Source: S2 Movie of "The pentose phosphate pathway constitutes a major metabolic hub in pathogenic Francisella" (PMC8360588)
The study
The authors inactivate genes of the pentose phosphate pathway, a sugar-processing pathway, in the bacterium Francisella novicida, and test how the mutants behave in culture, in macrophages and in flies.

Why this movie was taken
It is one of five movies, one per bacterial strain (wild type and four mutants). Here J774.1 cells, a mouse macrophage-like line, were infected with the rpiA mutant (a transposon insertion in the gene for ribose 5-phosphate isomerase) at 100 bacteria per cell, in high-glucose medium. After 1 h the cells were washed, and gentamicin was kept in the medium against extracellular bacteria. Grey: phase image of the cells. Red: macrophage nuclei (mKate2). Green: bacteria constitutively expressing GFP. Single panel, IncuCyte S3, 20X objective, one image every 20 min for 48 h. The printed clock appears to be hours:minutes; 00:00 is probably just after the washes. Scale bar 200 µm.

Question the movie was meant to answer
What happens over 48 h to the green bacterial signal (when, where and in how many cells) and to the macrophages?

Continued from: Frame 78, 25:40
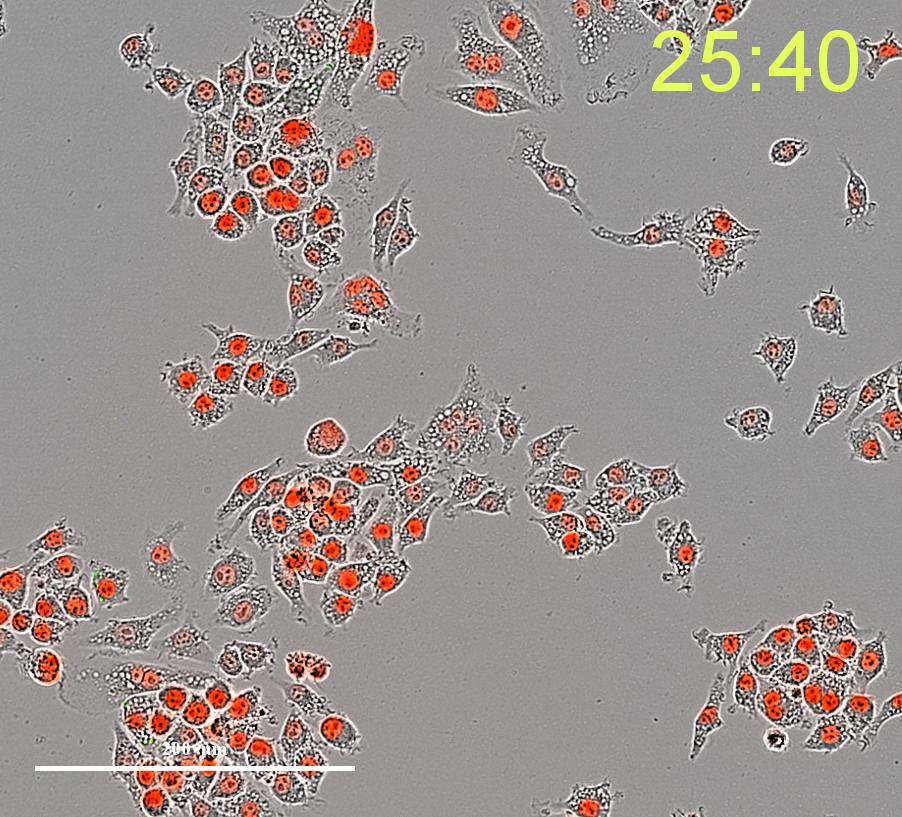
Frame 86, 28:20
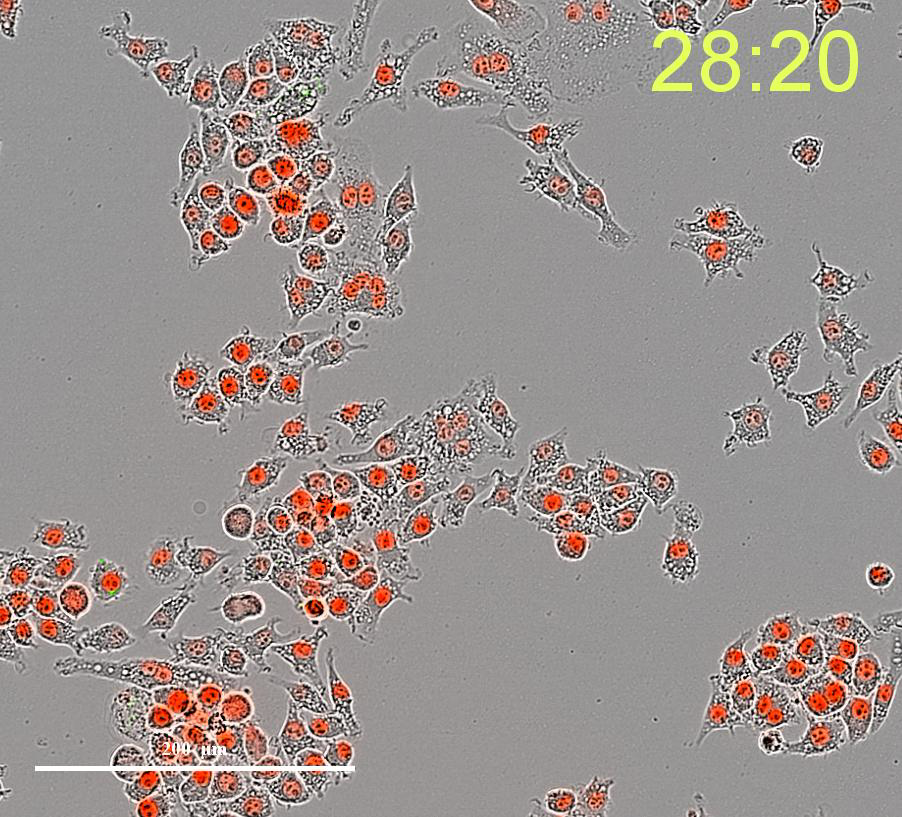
The macrophages as a population keep dividing at 28 h, but one of the few GFP-carrying hosts has probably died. At the lower cluster's edge, a specked cell kept its mKate2 nucleus until about 27:20. At 27:40 mKate2 was spread through it, and by 28:00 a pale, granular body without a clear nucleus lay there, with weak GFP specks scattered through it, as expected if its membranes failed. Bacteria may have triggered this, for example through inflammasome-driven pyroptosis, but GFP never filled the cell first, so unrelated death remains possible. This ends the earlier observation that the specked hosts stayed intact.

The edge-group host's summed GFP has roughly doubled since 25:40, the first sign that bacteria may be growing there, although clumping could also lift faint ones into view. The upper-cluster specks show no sustained rise. Both hosts survive without filling.

Near the central island, one pale cell rounded at 27:00 and was a pair by 27:20, while another is now pinching in two. The lobed cell from 25:40 was replaced by spread cells, favouring division over blebbing. At the island's lower edge, a cell broke into dark fragments with condensed mKate2, probably by apoptosis.

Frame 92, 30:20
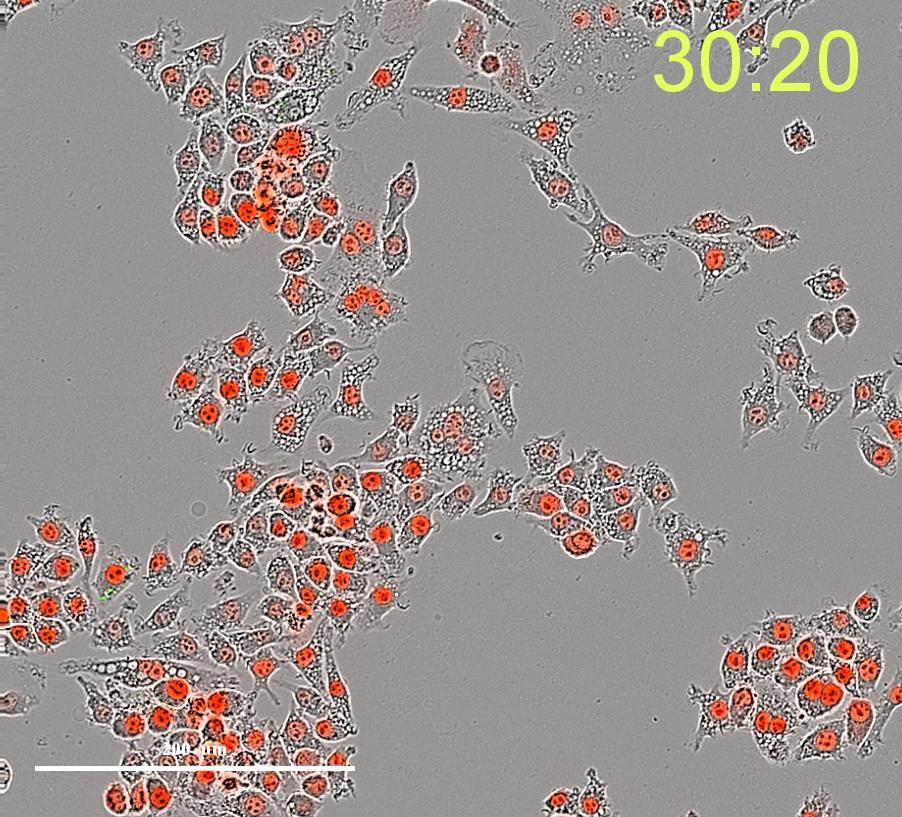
The edge-group macrophage is the one host where the rpiA mutant may be multiplying slowly. Its GFP specks held to its lower side from 28:40 and now form a longer row, with a few on its other flank, while its nucleus and processes stay intact. Clumping or regrouping of old bacteria could look similar. The upper-cluster host's specks are no brighter. In the lower cluster, the dead specked cell remains as a pale, granular, flattened corpse between its neighbours; its GFP has faded almost to nothing without any neighbour lighting up, so no spread is evident.

The other macrophages keep dividing. In the sparse group, one cell rounded at 29:40, split by 30:00 and has already re-spread, while another rounded at 30:00 and is now a pair. Beside the upper cluster, a binucleate cell rounded and now appears as two spreading bodies with a small round one between, perhaps a multipolar division.

Death is growing in the crowded island cores, where dark, condensed mKate2-positive fragments suggest apoptosis. Without GFP there, crowding is as likely a cause as infection.

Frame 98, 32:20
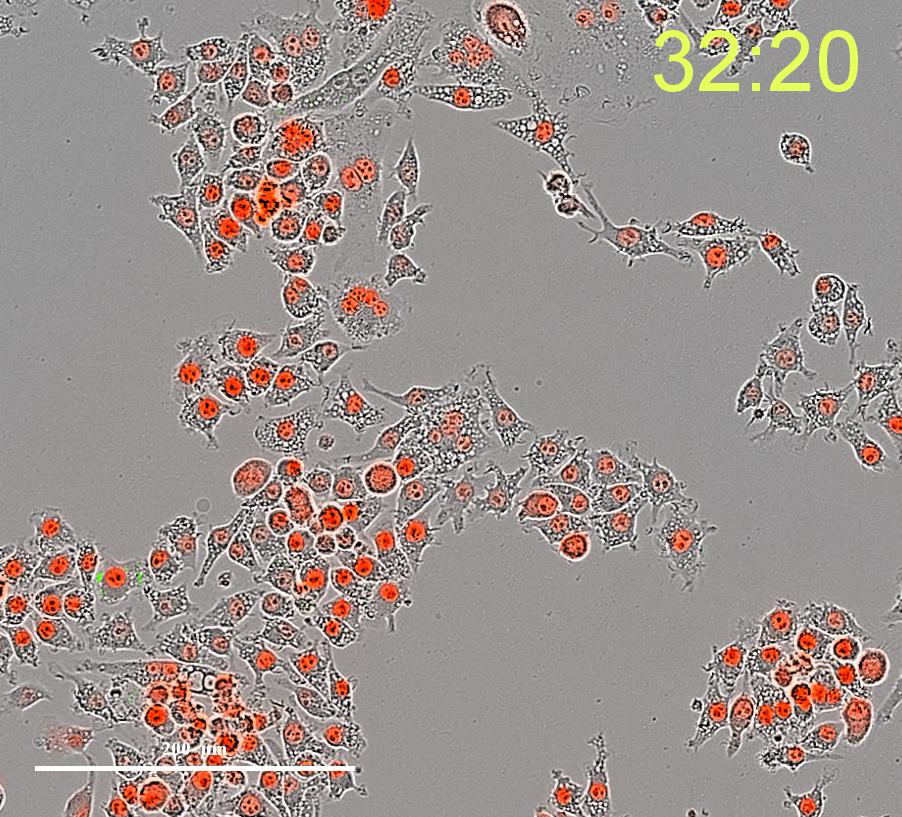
The rpiA mutant's load in the edge-group host is still creeping up. Its GFP specks have regrouped from a row on the lower side to both flanks of an intact nucleus, probably by vesicle traffic or cell movement, but their summed signal has also risen about 1.5- to 2-fold in two hours, which favours slow multiplication. The pale upper-cluster host has begun to stretch out of the cluster as a long cell, and its specks are barely detectable. Faint specks recur beside the fragmented cell at the central island's lower edge, so that death may involve bacteria, although autofluorescent debris fits too.

The macrophages keep dividing. Both cells beside the upper cluster rounded and split in turn, by 31:00 and 31:40, giving four daughters, and a spindle cell in the chain across from them rounded at 32:00 and is now a pair. Near the lower cluster, a cell that rounded by 31:00 split at about 31:40, and its daughters have already flattened apart. The binucleate cell at the top instead gathered its mKate2 into four nuclei inside one body by 31:20, so its cytokinesis failed. Large round cells in the central island are probably entering mitosis.

Condensed fragments are accumulating in the lower cluster's crowded core, consistent with continuing apoptosis.

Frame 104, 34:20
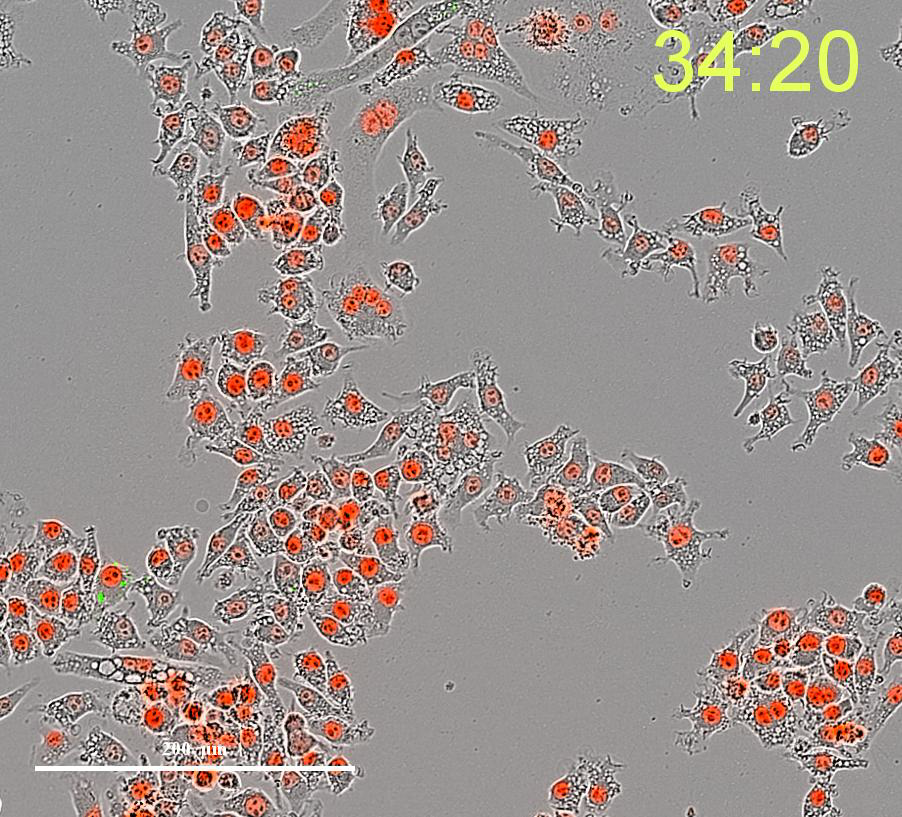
Cell death is becoming more frequent among the macrophages while the others keep dividing. A large round cell in the sheet beside the upper cluster turned knobbly by 32:40 and is now a ragged, granular body with speckled mKate2, as in apoptotic blebbing. Two rounded cells in the central island's side lobe followed by about 33:20; they may have died during mitosis. New mKate2-positive fragments mark the island opposite too. No GFP burst accompanies these deaths, so crowding, faulty mitosis or undetected bacteria all remain possible.

Division continues: the two large round cells in the central island had split by 32:40, confirming mitosis, and a chain cell rounded at 33:00, divided by 33:20 and re-spread.

GFP is again evident around the upper cluster, with specks now along a long, intact cell, so their near-disappearance at 32:20 was not clearance. The edge-group host carries a brighter patch on one flank. Slow rpiA growth or bacterial clumping could explain that; neither host is filling with bacteria.

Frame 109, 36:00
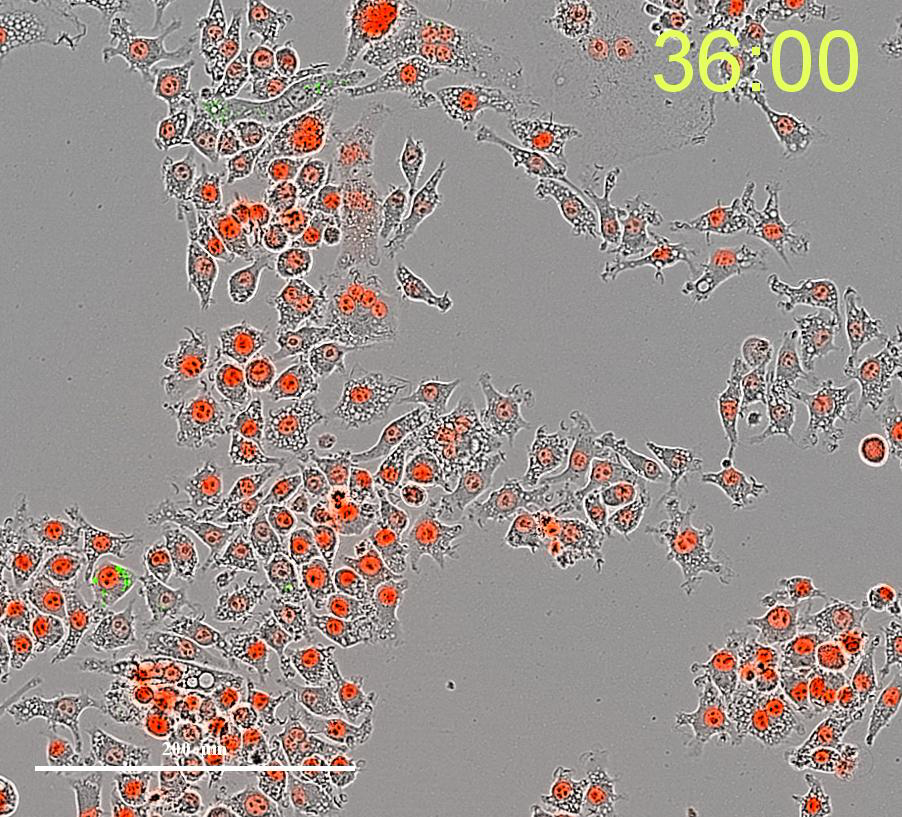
The rpiA mutant's GFP is now climbing in two hosts, so limited bacterial growth has become more likely. In the edge-group macrophage, specks on both flanks form a denser patch along one side of its intact nucleus. The host has become more compact, which packs existing bacteria together, but its summed GFP has also risen by about 70% since 34:20. Around the upper cluster, GFP in and around the long host has risen more than threefold, with specks inside it and around small cells at its tip. Direct transfer is possible, as seen between J774 cells with another *Francisella* (PMC4786427), but overlapping cells could look the same. Fainter specks recur in the central island without filling a cell.

The hosts remain active: one macrophage crawled from the edge group to the central island, trailing a long tail that it then retracted. A sparse-group cell became a round pair at 35:20 and re-spread, while a nearby cell rounded, probably entering mitosis. The binucleate giant beside the upper cluster drew up by 34:40 with dispersed mKate2, then became two thin bodies with grainy mKate2, suggesting abnormal division or lysis. Debris still marks the crowded cores, without GFP bursts.

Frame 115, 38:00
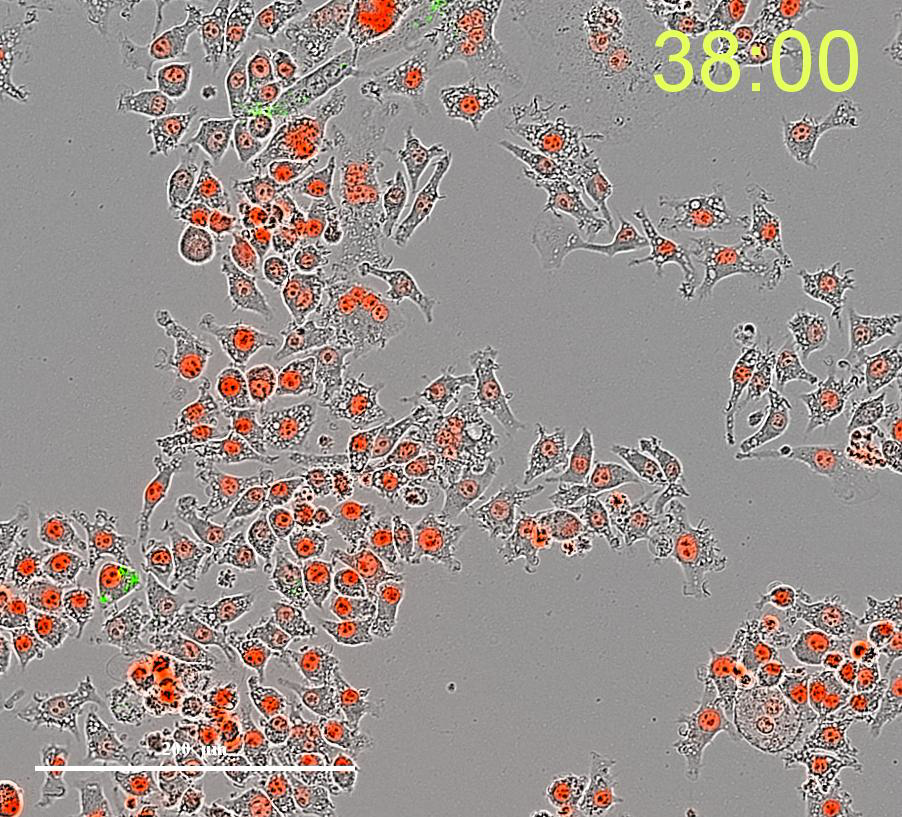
The edge-group macrophage still tolerates a growing rpiA load. Its GFP patch spread into separate spots by 37:20 as the flank flattened, then packed together again by 38:00. Packing changes how bright the patch looks, but the summed GFP was as high when the host was spread, and above its 36:00 level, so slow growth underlies it. Beside the upper cluster, GFP has roughly doubled in the long host and now lies at both ends: the cell reaches far past its bright neighbour, and some specks have been carried into its thin upper arm.

Other macrophages are dying without visible GFP. The sparse-group cell I read as entering mitosis stayed round for over an hour, then fragmented, suggesting death in or before mitosis. In the lower cluster, the heavily vacuolated binucleate cell collapsed by 37:00. In the island opposite, another binucleate cell swelled with mKate2 spreading through it at 37:40, then became a pale balloon as the mKate2 faded, suggesting leaking membranes.

Division continues: one cell above the central island rounded at 37:00 and split by 37:20. The grainy mKate2 beside the upper cluster has regathered into several nuclei, favouring failed cytokinesis over the lysis suggested earlier.

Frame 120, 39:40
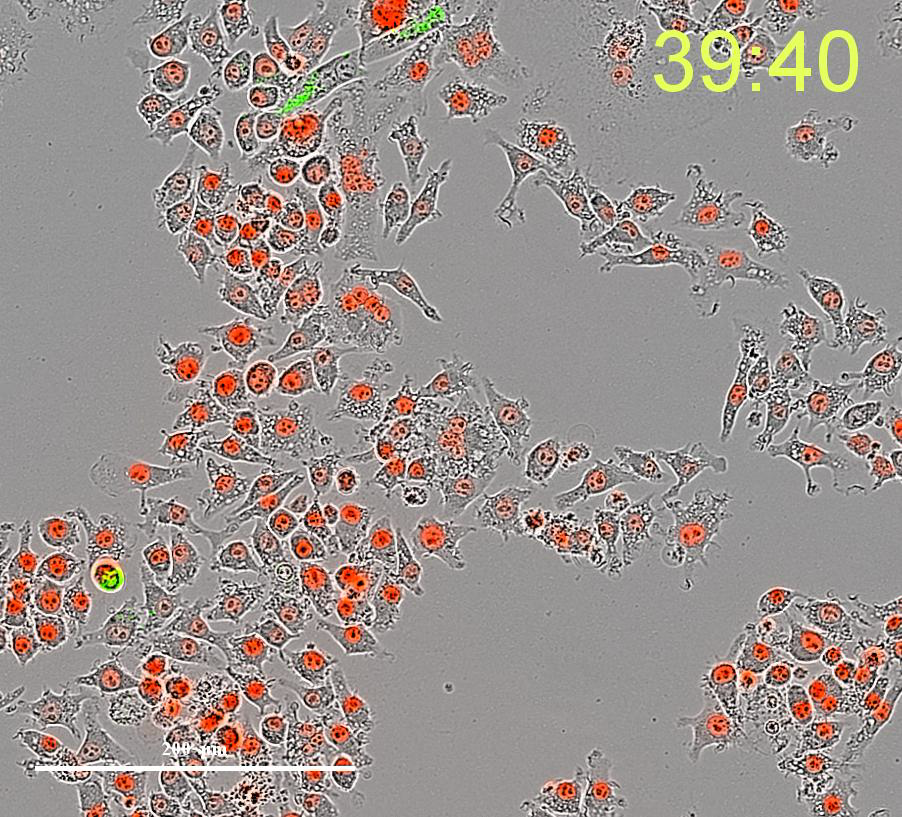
The edge-group macrophage has rounded up abruptly around its bacterial load, ending its long survival as a spread host. Its GFP had thickened into a crescent beside the intact nucleus by 39:20, reaching the highest total so far; by 39:40 the cell is a small, bright-edged sphere with GFP across about half of it. Mitosis or early death could both cause this, and whether it splits or fragments should decide. Summed GFP dropped on rounding, probably because the bacteria now overlie one another and the nucleus, so it no longer measures their number. Faint specks in an adjacent cell permit, but do not prove, transfer.

GFP has also become far denser at both ends of the long host beside the upper cluster, where it forms continuous streaks and has more than doubled since 38:00. Multiplication of the rpiA mutant is therefore well supported there, although only in a few hosts.

A faintly specked central-island cell turned pale and swollen by 38:40, then left a shrunken, refractile nuclear remnant among vesicles, so it died, with specks still around it. The swollen binucleate cell in the opposite island also collapsed, without visible GFP, so infection does not explain every death.

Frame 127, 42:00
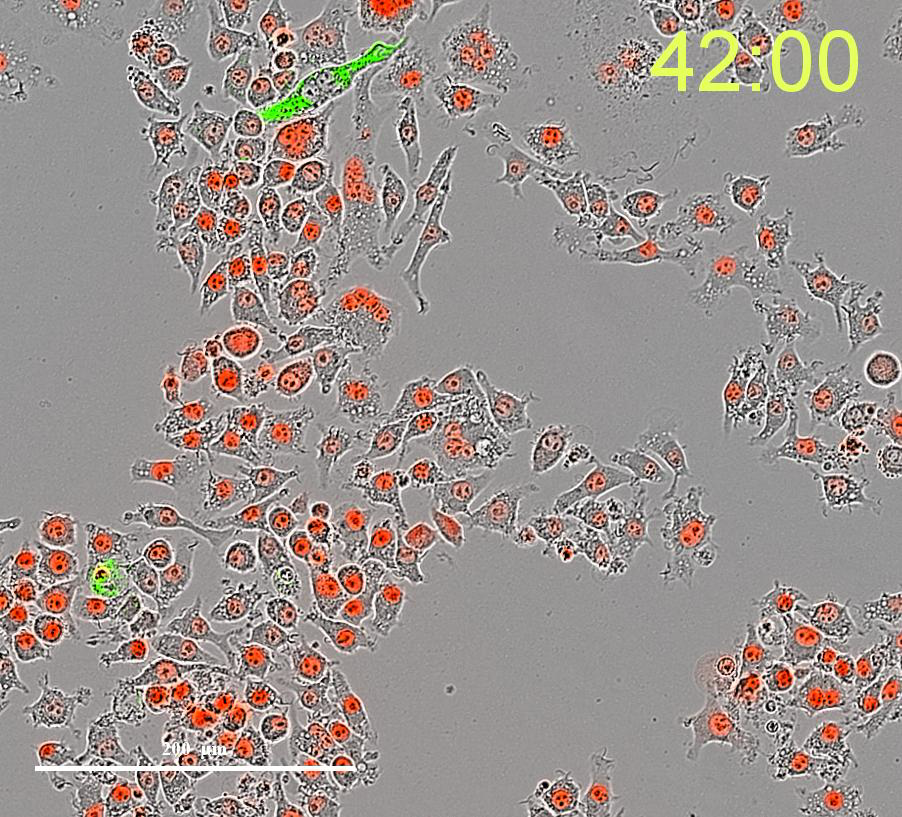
The rpiA mutant is multiplying productively in one macrophage. Beside the upper cluster, GFP at both ends of the long, spindle-shaped host brightened steadily and joined along its length by 42:00, sparing mainly the nuclear region. Its total more than doubled between 39:40 and 42:00 while the cell stayed extended, so clumping or rounding does not explain it, and bacteria growing in the cytosol fit best.

The rounded edge-group host died rather than divided. It elongated at 40:00, then at 40:20 became a flat, ragged body with its mKate2 dispersed, suggesting membrane rupture. GFP then spread around a shrunken nuclear remnant, regaining about its total from before rounding but not exceeding it; pyroptosis is possible, but unproven.

Carrying a few bacteria does not block host division. A specked cell at the long host's tip rounded at 40:40 and was a pair by 41:20, and a specked neighbour of the dead host rounded by 41:40 with mKate2 spread through it and is now two small bodies. How these cells acquired specks, by transfer or separate infection, is not visible.

Most macrophages still show no GFP, and some still divide: a cell at the central island's far edge rounded at 41:40 and is now a pair. Another fragmented without GFP.

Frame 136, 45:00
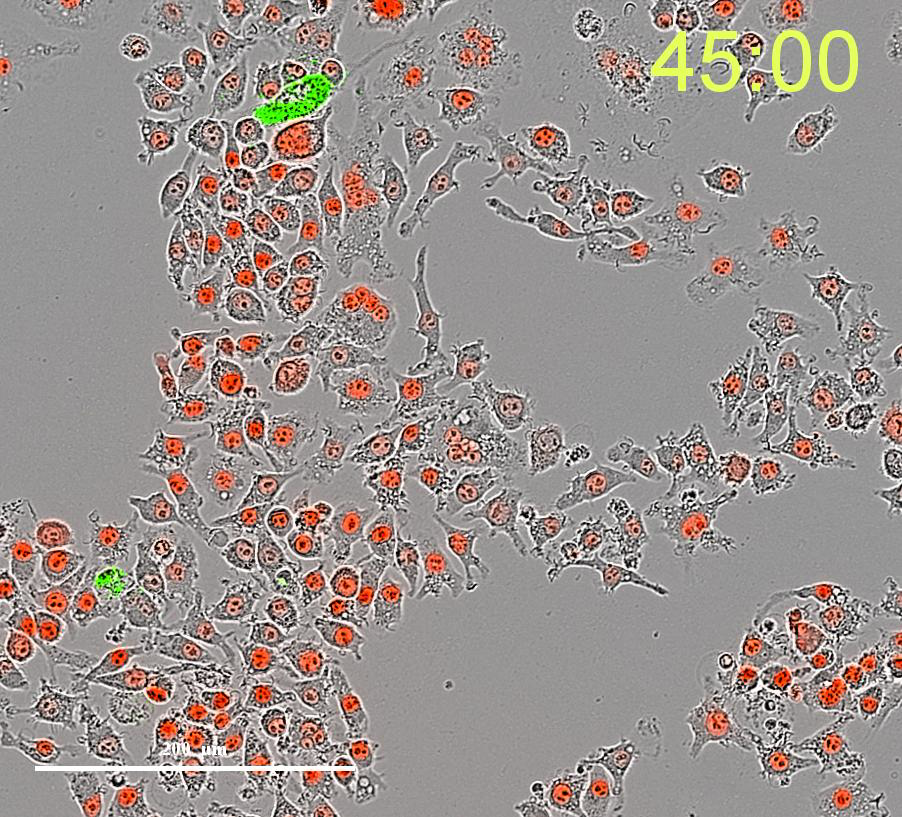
The rpiA mutant now packs the upper-cluster macrophage, which is still holding together. From 42:00 to 42:40 that cell drew in its upper arm, leaving a thin, weakly GFP-positive tail, and by 45:00 it was a shorter, broader body. Dense GFP occupies most of it around a clear central region. Yet its total GFP has hardly risen since 42:20, in contrast to the steep climb before. The bacteria may be running out of host nutrients or space, although partial saturation of the signal could hide further growth. No lysis or clear transfer to neighbours is visible.

The dead edge-group host has lost its mKate2-positive nuclear remnant and its GFP has contracted into a ragged clump of nearly constant total, consistent with bacteria left in a collapsed corpse, perhaps now exposed to gentamicin and no longer multiplying. No neighbour has lit up, although one nearby cell condensed after 44:00, probably dying.

Elsewhere GFP-negative cells still divide, including a new pair in the chain by 44:00. A cell in the opposite island rounded at 43:00, then flattened with diffuse mKate2: failed mitosis or lysis, without GFP.

